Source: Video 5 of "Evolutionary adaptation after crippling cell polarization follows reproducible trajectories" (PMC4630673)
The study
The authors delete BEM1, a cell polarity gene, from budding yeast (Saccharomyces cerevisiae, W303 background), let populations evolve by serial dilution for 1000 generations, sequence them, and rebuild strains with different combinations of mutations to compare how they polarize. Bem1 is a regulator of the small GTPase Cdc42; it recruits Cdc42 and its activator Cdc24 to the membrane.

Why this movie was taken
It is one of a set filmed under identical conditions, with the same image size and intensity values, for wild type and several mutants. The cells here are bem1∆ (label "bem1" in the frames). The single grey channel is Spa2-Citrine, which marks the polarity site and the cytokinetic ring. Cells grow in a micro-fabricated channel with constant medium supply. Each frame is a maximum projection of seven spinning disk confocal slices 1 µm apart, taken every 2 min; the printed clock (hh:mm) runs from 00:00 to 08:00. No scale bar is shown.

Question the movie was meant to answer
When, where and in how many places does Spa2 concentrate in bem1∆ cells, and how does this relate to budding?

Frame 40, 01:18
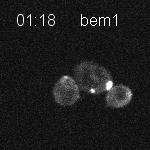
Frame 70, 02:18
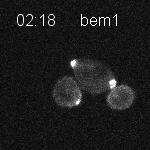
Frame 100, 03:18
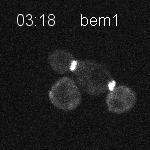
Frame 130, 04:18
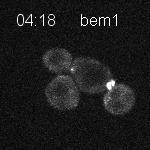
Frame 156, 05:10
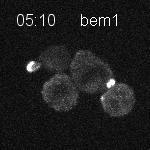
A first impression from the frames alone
A Spa2 site outlives two complete bud cycles in the same cell. Seen: the cluster forms at 01:12 to 01:18 and stays intense to 08:00. In that time the same mother makes and divides off two buds, whose tip and neck Spa2 disperse on schedule. No enlarging bud ever forms at this site. Established: polarisome proteins normally leave the tip during the apical-isotropic switch and return to the neck at mitotic exit. Inference: this assembly is insulated from the signals that clear the other sites. It could be an arrested micro-bud, a Spa2 condensate uncoupled from Cdc42, or a polarity cap that escapes dispersal. It is not explained by simply weak feedback, because it is the most stable site in the movie.

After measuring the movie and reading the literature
A leftover polarity spot outlives two yeast buds
In one yeast cell lacking BEM1, a spot of the polarity protein Spa2 lost roughly 40-50% of its signal about half an hour after it appeared, and the rest then stayed for six hours while the cell made two buds elsewhere; the authors already mention this persistent, budless spot in their video legend.

What cannot be tested comes first. There is one such site, in one cell, in the only bem1∆ Spa2 movie, with no brightfield, septin, membrane or photobleaching data. The cause of its persistence is therefore inferred.

What is seen is clear. A Spa2 cluster appears on the large mother at 01:12, beside its right-hand neighbour, and is detected in all 205 remaining frames; it is 1 of 19 tracks, and the next longest spans 39 frames. It belongs to the mother: while it grows her cytoplasm loses 51% of its signal, against 19% and 14% in the neighbours. Meanwhile she makes two buds elsewhere.

The site is not uniformly resistant. After about 25 min of growth it spreads as a bar along the cortex, then loses 40% of its area and about half of its fitted signal between f50 and f54. A new site starts at the opposite pole at f57. The mother's cytoplasm recovers, but relative to the left cell the recovery lags by a few minutes and stays incomplete. The remnant then holds an area of about 49-59 px until f219 and dims to 42. So the first reader's insulation can apply only to the remnant, and is itself untested.

My best explanation, at about 50%, is a failed budding attempt that left Spa2 in a stalled or sealed stub at the cell edge. Against it, the remnant gains about 17% in area, and 20-30% in fitted signal, up to about f135, and shows no clear bleaching for a long time. An open, exchanging cap (about 30%) fits those two facts better, but the remnant shows no inverse relation with the mother's cytoplasm (rho 0.16, weaker than with a neighbour, 0.43). Saturated pixels make all amounts estimates.

A constant remnant was found in 0 of 4 other movies. In bem1∆ bem3∆ a site recurs at one place for about 7 h but repeatedly fades and refills. The longest wild-type track is a chain of neck and bud sites ending in a bud.

The source reports the main point: the Video 5 legend describes 'one site of Spa2 accumulation that persists for most of the video, but does not lead to a bud emerging', and Figure 4A appears to show it. Papers on failed polarity dispersal, coexisting sites and Spa2 condensates describe related but different cases. Only the partial release followed by a lasting remnant goes beyond the passages read, from a single cell. The finding is real and already in the source.

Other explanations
1) Open micro-bud or cortical cap still exchanging with the mother but not growing (about 30%). For: gain up to about f135, no obvious bleaching for about 150 frames; in Video 6 a fixed site repeatedly refills. Against: no inverse relation with the mother's cytoplasm or other sites. Untested by photobleaching.
2) Spa2 condensate or aggregate uncoupled from Cdc42 (about 12%). For: compact, stable, bright. Against: 40-50% left it within about 8 min; published Spa2 condensates in cells follow energy depletion. No Cdc42 reporter here.
3) Signal maintained by the neighbour or by an old mother-neighbour contact or neck (about 6%). For: orientation follows the interface and the right cell never buds. Against: the mother lost far more cytoplasmic Spa2 (-51% against -19%) while it formed.
4) Autofluorescent or dead particle (about 2%). Against: gradual growth over 10 frames with matching loss from the mother.
The first reader's 'insulated from the signals that clear the other sites' can apply only to the remnant, because part of the site did clear; insulation itself is untested. Weak feedback is not excluded as a contributor.

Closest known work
Nearest: PMC4630673 (source; opened in passages): the same movie and same persistent non-budding site. Left as new: only the partial-release kinetics, in one cell.
PMC7308332 (opened in passages): haspin mutants keep Cdc24 and Cdc42-GTP at the bud tip, mainly under mitotic delay. Same: a site not cleared. Differs: tip of a formed bud, not a budless site lasting two cycles.
PMC7593642 (opened in passages): review of polarity-cluster resolution.
PMC8116050 (opened in passages): polarity sites coexist, and 'aborted competition', when protein amount or cell size is raised. Differs: those sites give rise to buds.
PMC6838200 (opened in passages): Spa2 droplets in vitro, Spa2 condensates under energy depletion. Differs: stress-induced.
Search results only, not opened: PMC13022240, PMC3582507, PMC4728132.

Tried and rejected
Exchange test by correlating remnant area with cytoplasm: mother rho 0.16, left 0.26, right 0.43, all positive, so it mainly reads shared brightness or focus and does not show competition. Peak intensity from the censored fit jumps between about 200 and 1000; only the integral is used, and cautiously. First cytoplasm regions were off-centre and were replaced. Bleaching could not be separated from synthesis: field sum is flat for f6-36. Early group drift settles by about f31. Automatic segmentation split and merged cells and was not used. Scale not used: the Figure 4A bar, labelled 10 µm, spans about 20 movie pixels by eye, which seems too coarse. Not run: second bem1∆ fluorescence movie (none in the set), brightfield, septin or photobleaching data (none).

